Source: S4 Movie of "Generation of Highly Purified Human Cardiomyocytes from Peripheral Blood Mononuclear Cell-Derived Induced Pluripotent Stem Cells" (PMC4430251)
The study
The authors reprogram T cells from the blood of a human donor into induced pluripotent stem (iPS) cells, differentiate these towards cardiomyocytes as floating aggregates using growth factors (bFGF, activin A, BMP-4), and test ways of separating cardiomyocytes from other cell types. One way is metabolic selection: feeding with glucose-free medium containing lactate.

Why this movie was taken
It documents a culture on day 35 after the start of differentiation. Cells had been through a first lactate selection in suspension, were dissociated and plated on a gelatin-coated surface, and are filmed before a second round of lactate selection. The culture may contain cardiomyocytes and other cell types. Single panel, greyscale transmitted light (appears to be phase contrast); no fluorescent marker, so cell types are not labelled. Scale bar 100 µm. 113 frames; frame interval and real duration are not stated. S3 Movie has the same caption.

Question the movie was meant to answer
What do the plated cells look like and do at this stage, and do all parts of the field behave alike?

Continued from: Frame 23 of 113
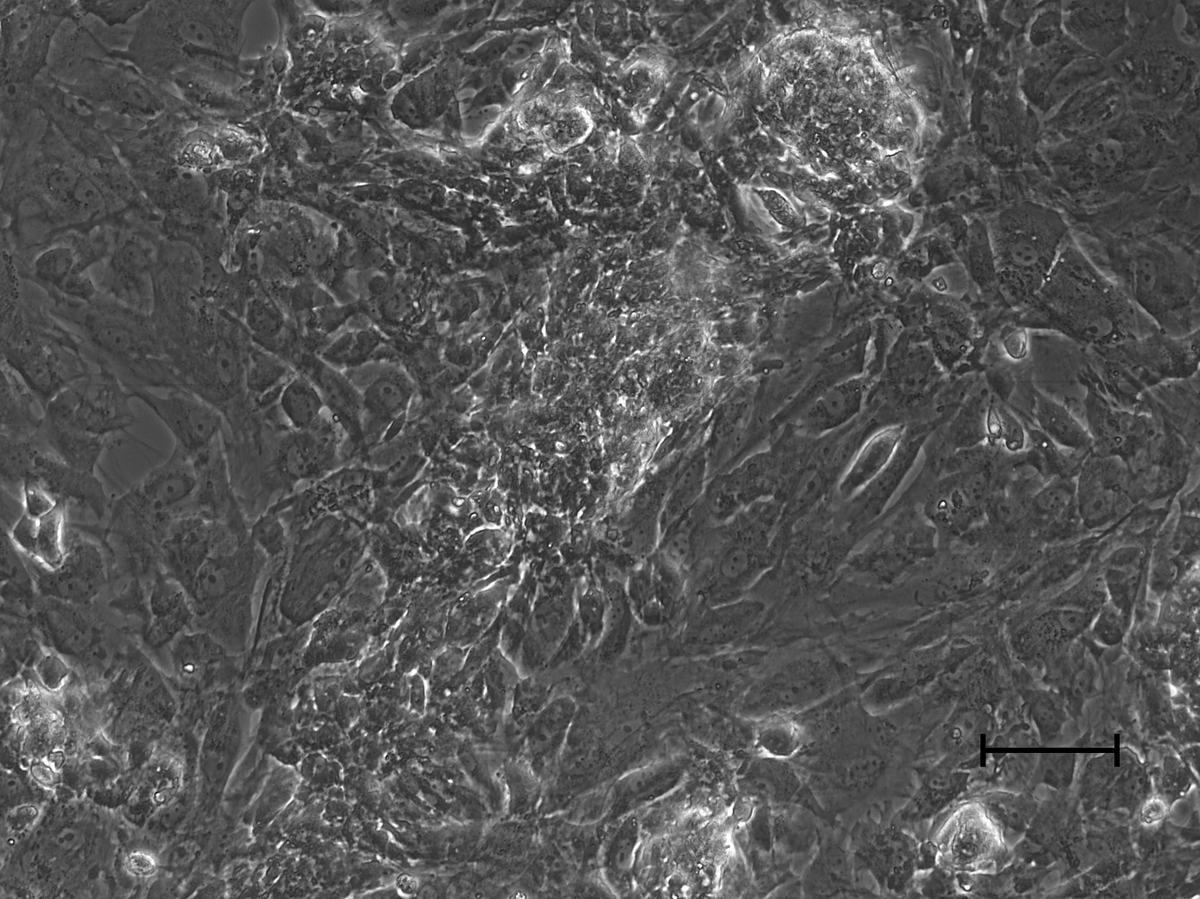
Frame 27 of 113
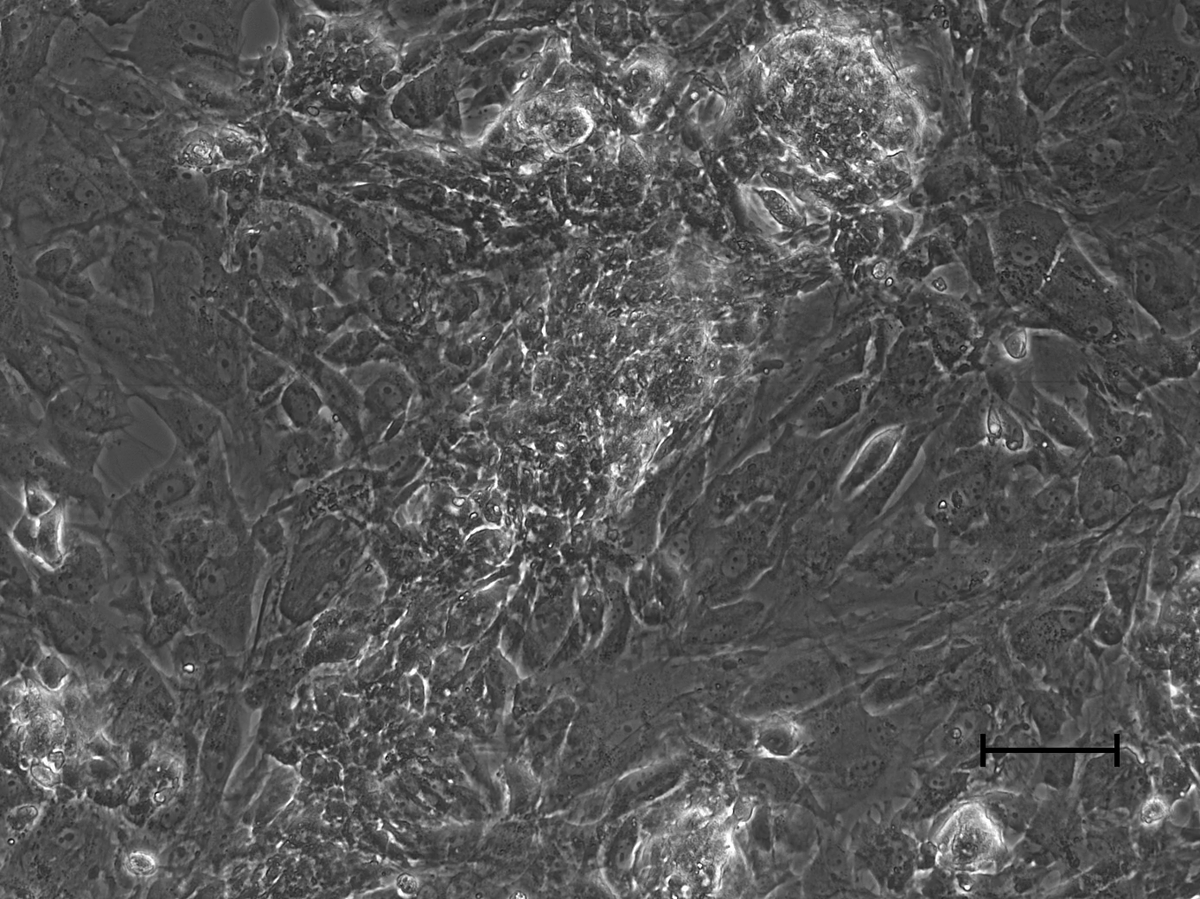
The beating tissue is probably in diastole after its second beat. The upper tract, the large mound and the lower tract keep their granules and borders in place throughout the interval, and the dark body on the adjoining flat sheet does not move measurably. With no further recoil visible, relaxation was essentially complete by the previous note. Cytosolic calcium is presumably low and the sarcomeres at rest length, while pacemaker currents or spontaneous calcium release may be bringing some cells toward threshold; none of this can be seen in phase contrast.

A still phase after each movement suggests brief contractions separated by longer rests. The first two onsets were 13 frames apart, so a steady rhythm would place the next near frame 32; a clear departure would point to irregular firing. The flat and spindle-shaped cells are also still, but during this pause stillness cannot distinguish non-muscle cells from resting cardiomyocytes.

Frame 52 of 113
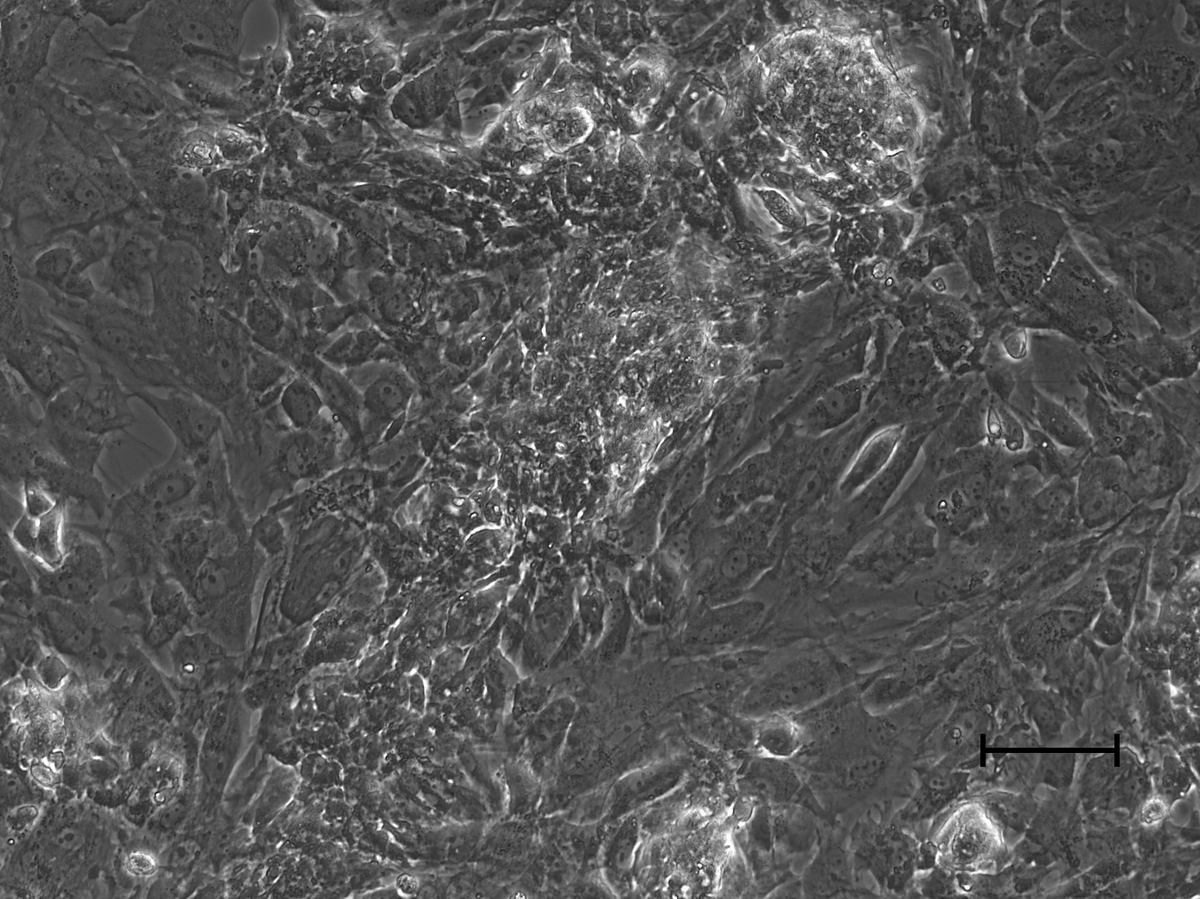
The beating tissue completes two more contractions and returns to the same resting state after each. One starts at frame 31 and is over by about frame 36; the next starts at frame 44 and is over by about frame 48. In both, the tract's granules and borders smear abruptly, stay displaced for two or three frames, and settle back. At rest, the tract, the mounds and the dark body on the adjoining sheet sit almost exactly where they did in the previous pause, so the shortening is elastic and leaves no visible lasting remodelling.

All four contractions so far fit one steady cycle of about 12.4 frames. Such regularity suggests a pacemaker driving coupled cardiomyocytes, with calcium cleared before each new action potential. The smaller separate mounds take part in every beat, so they either follow the same pacemaker or are linked to the tract by cells that conduct.

The spindle-shaped and distant flat cells stay still even during the contractions. This supports their being non-muscle cells or cells without excitation-contraction coupling, but does not prove it.

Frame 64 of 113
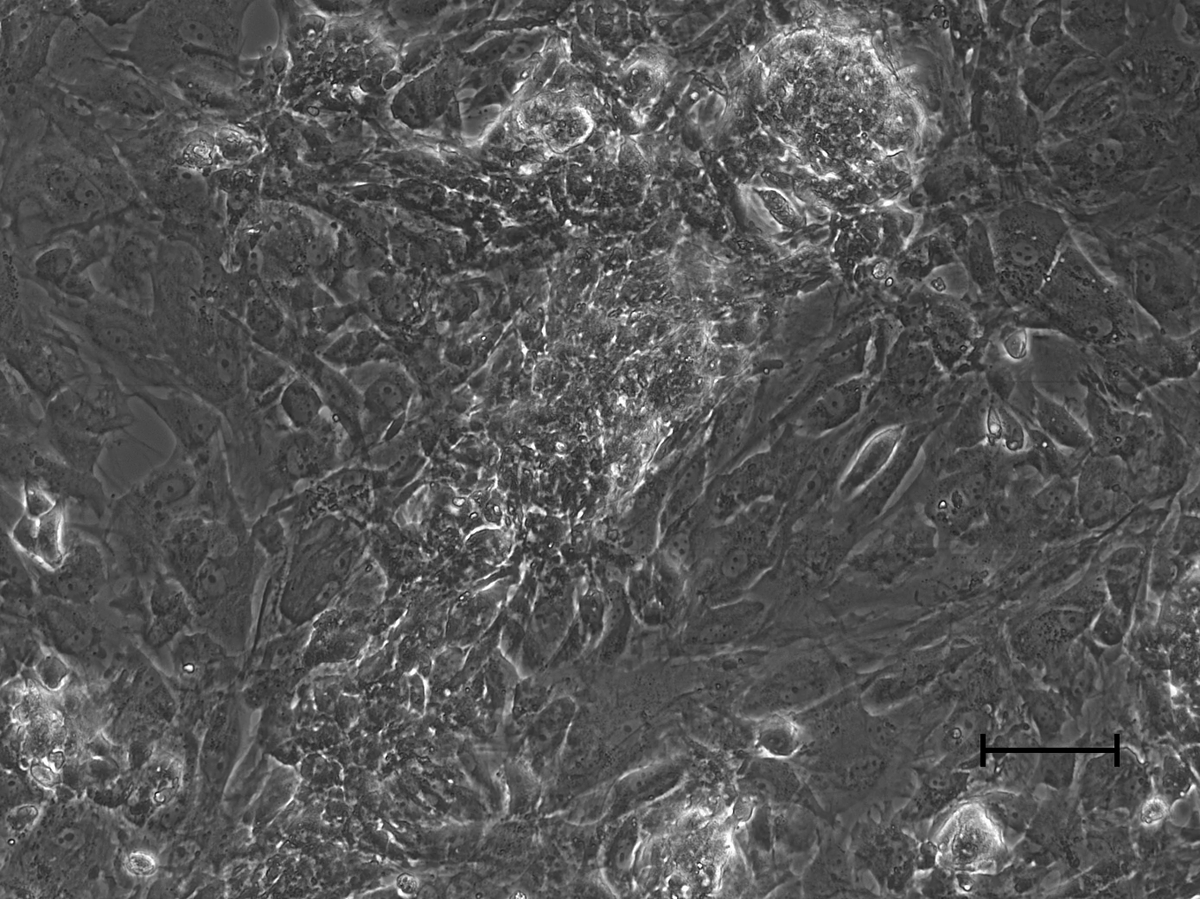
The beating tissue completes another contraction and returns to the same resting state. The tract is still at first; at frame 56 its upper and lower parts, the large mound and the smaller mounds all move together, peak shortening follows a frame later, and by about frame 60 the granules and borders are nearly back in their resting pattern. Calcium release and removal still seem to work beat after beat, and this onset keeps the interval of about 12.4 frames.

The lower tract already reaches about three quarters of its full displacement in the onset frame, much like the upper end, so the tract contracts as one unit at this frame rate. In stem cell-derived human cardiomyocyte sheets, excitation travels at roughly 35 to 120 mm/s (PMC5339708). At that speed it would cross this tract, about 0.6 mm long, in some 5 to 17 ms, so simultaneous movement is compatible with ordinary gap-junction conduction and says nothing about where the beat begins.

The spindle-shaped and distant flat cells hold their nuclei and outlines throughout, as before.

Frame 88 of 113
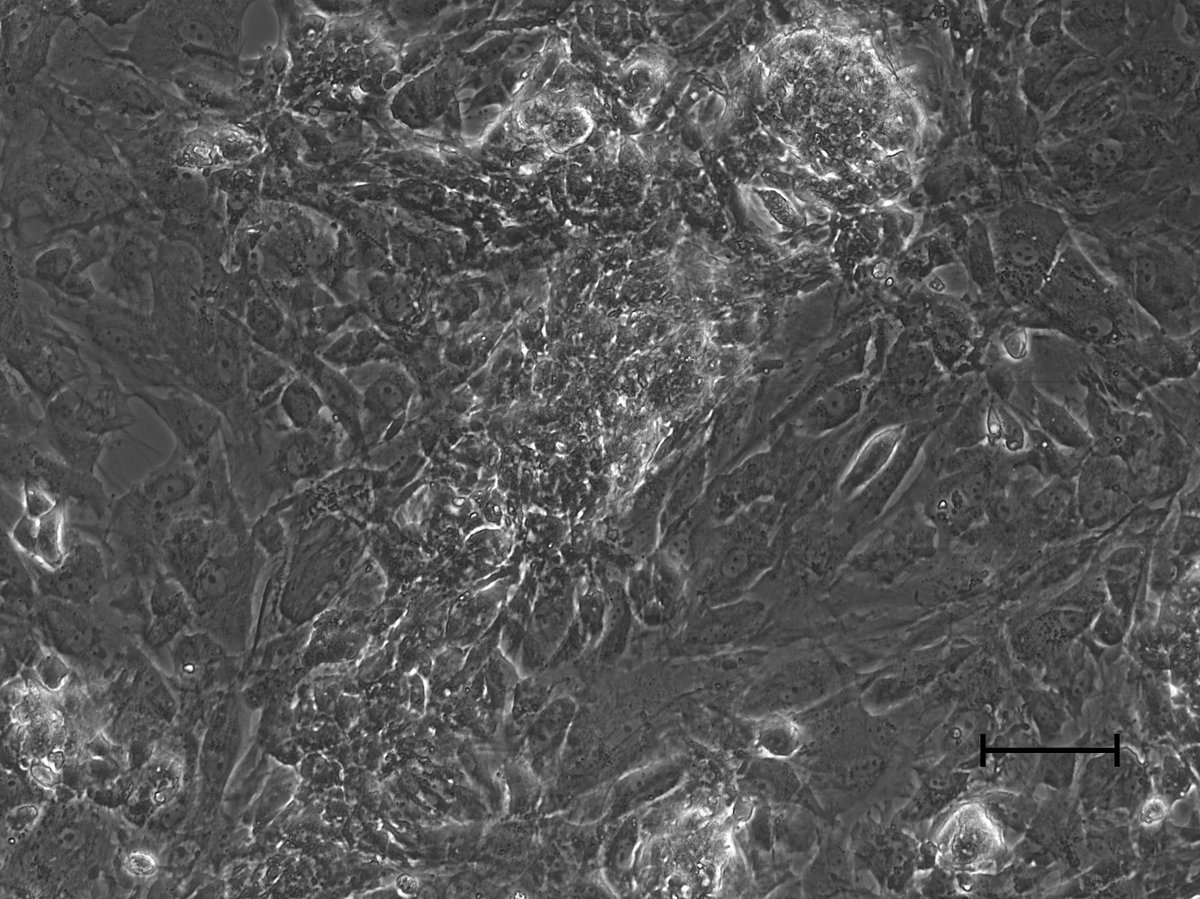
The beating tissue completes two more contractions and returns to the same resting architecture each time, so repeated shortening is still elastic. One starts at frame 68 and is over by about frame 73; the other starts at about frame 81 and is over by about frame 85. In each, the tract smears and converges on its middle, the large mound brightens and softens, and the smaller mounds draw in together with them. The onset is quick and rest occupies more than half of the cycle, as expected if calcium is released abruptly, then cleared well before the next action potential.

The interval remains about 12.3 to 12.4 frames, consistent with one pacemaker region driving all the contracting clusters. Independent pacemakers would be expected to drift apart over this many beats, and they do not.

The spindle-shaped and distant flat cells again keep their nuclei and outlines while the tract moves. They also neither divide nor migrate visibly, but the movie probably spans too few beats to judge proliferation.

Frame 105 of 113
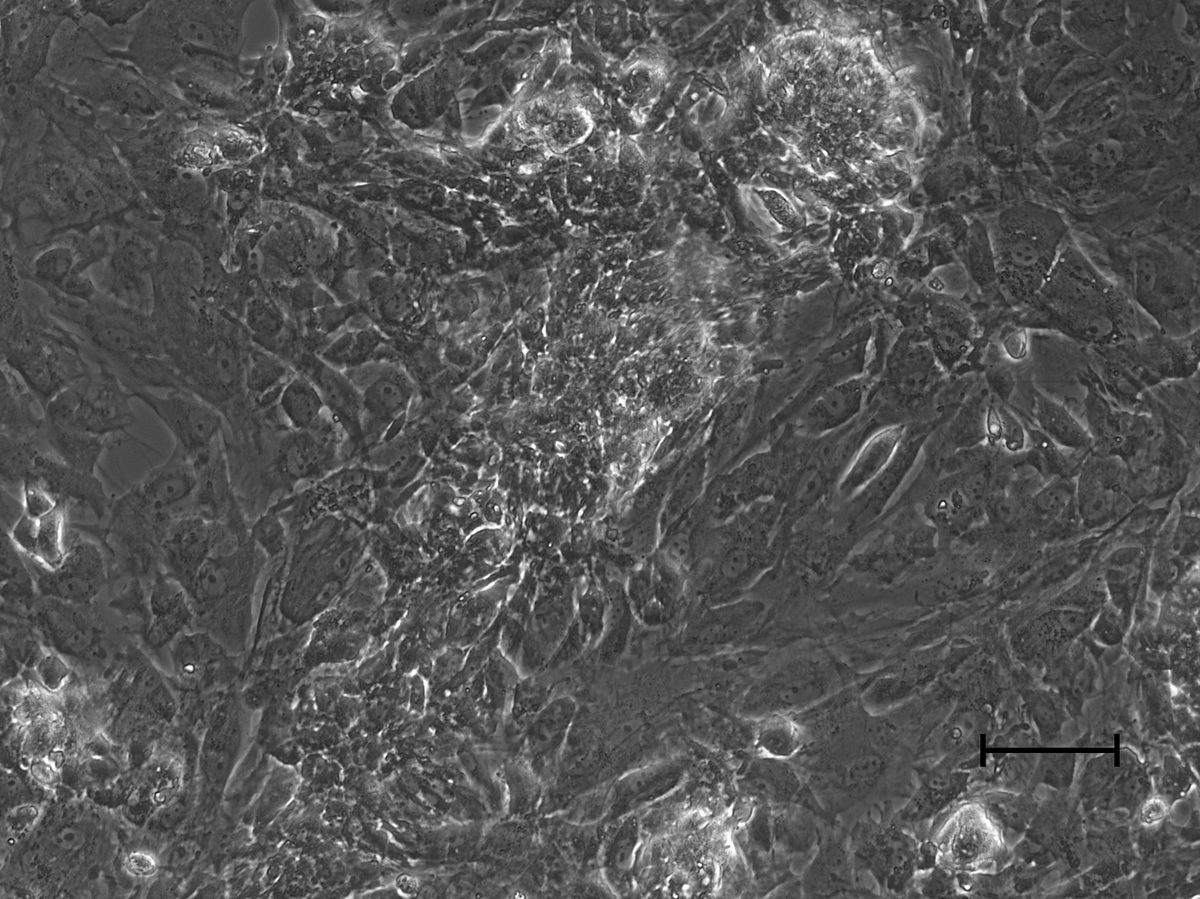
The beating tissue completes one full cycle and is now starting the next contraction. The tract shortens at frame 93, stays displaced through frame 95, and nearly regains its resting granules and borders by about frame 97. It then rests until the current frame, when streaks return beside the large mound and the mound's interior softens. The interval is again about 12.4 frames, so a stable pacemaker region is the likely driver, though phase contrast cannot locate it.

The lower tract is also moving at this onset. Its shift is still under a micrometre, so its borders look crisp, but it has covered nearly the same fraction of its coming displacement as the upper end. No upper-first spread can therefore be claimed.

The smaller, separate mounds contract with the tract at frame 93 and begin again now. They move only about 1 to 3 µm, against 4 to 6 µm in the tract, which makes them easy to overlook. Compact, piled-up growth therefore matches contraction well across this field, while the distant flat cells and the spindle-shaped cell stay still between the clusters.

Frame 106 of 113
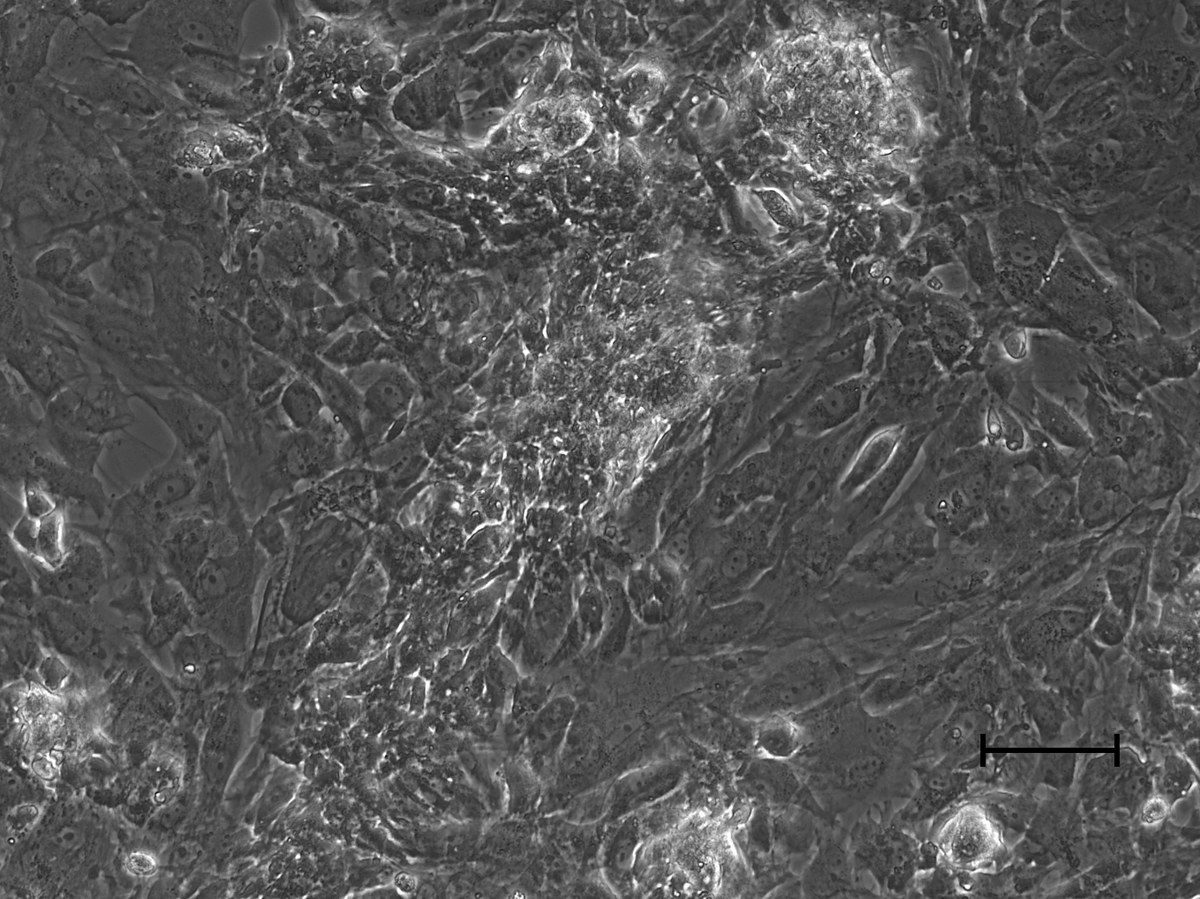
The contraction that began at the previous frame is now approaching peak shortening throughout the compact tissue. Most streaks have resolved into granules and borders at shifted positions, so the cells are slowing, probably as cross-bridges hold tension while calcium is still high. The two ends of the tract have moved about 4 to 5 µm toward its middle. The dark body on the adjoining flat sheet has moved about 2 µm toward the tract, repeating the early inward pull and supporting force transmission through adhesions rather than a change of focus alone.

The lower tract rearranges its bright borders and the large mound brightens and blurs in the same step. The small ringed mound beside the upper tract also shortens, and the isolated mounds farther away draw in too. Several of these show local convergence of their own, with little movement in the flat cells that separate them from the tract, so they are probably contracting actively rather than being tugged.

The spindle-shaped and distant flat cells keep their nuclei and outlines in place. Flat cells near the tract shift by about half a micrometre, so the pull fades within a short distance.

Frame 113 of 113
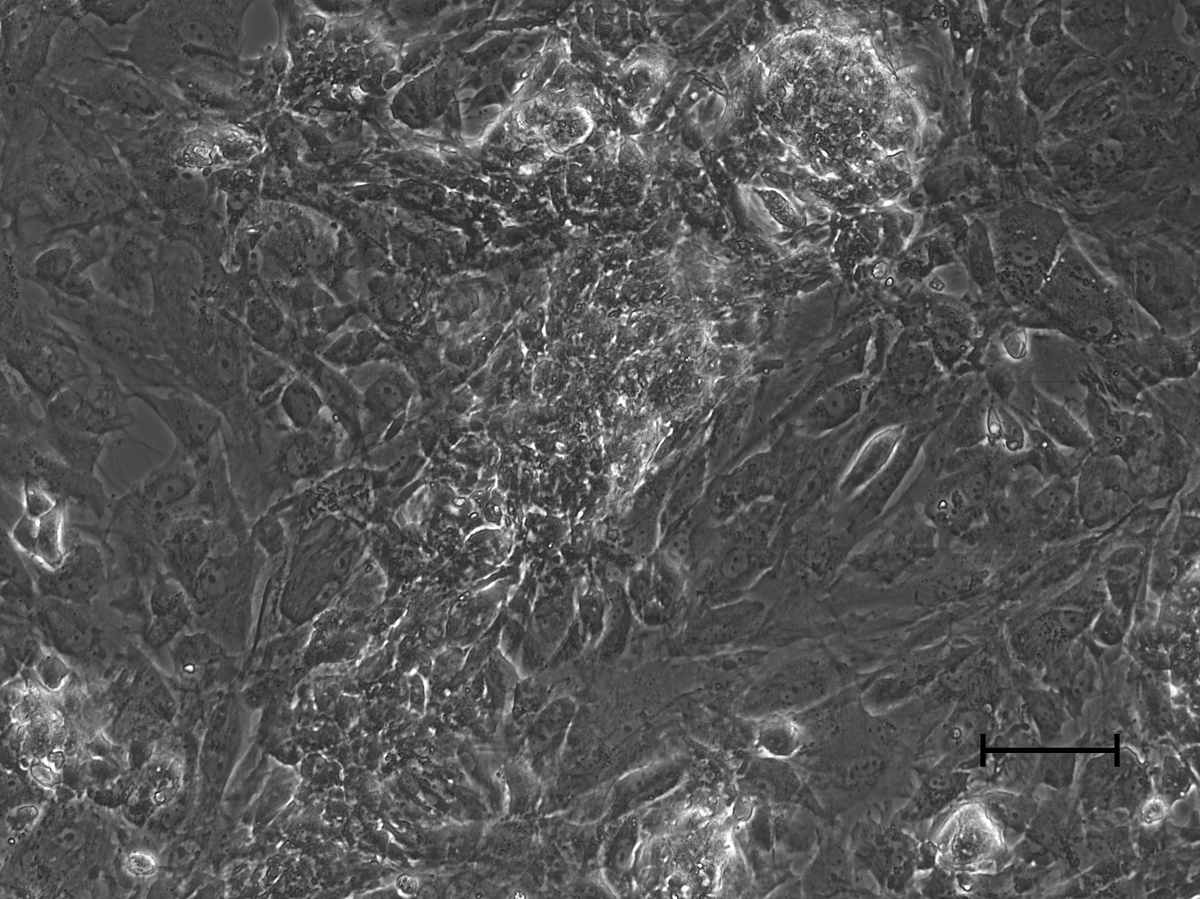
The beating tissue relaxes from its last recorded contraction and ends the movie in diastole. The tract and large mound are at peak shortening at frame 107, recoil through about frame 109, and barely change from frame 111 onward. As they do, the dark body on the adjoining flat sheet springs back outward by about 2 µm, and the lower tract's bright borders give way to the darker resting pattern. Calcium removal and cross-bridge detachment, followed by elastic recoil, explain this phase well. The smaller mounds again reach rest slightly before the tract.

At about 12.4 frames per cycle, the next beat would fall some four frames after the movie ends, so this stillness is expected.

The field therefore does not behave alike: a tract and several mounds, probably cardiomyocytes, beat together, while between and around them lie flat and spindle-shaped cells that show no beat of their own. Those are probably non-muscle survivors, the likely target of the second lactate selection, but without markers quiet cardiomyocytes among them cannot be excluded.

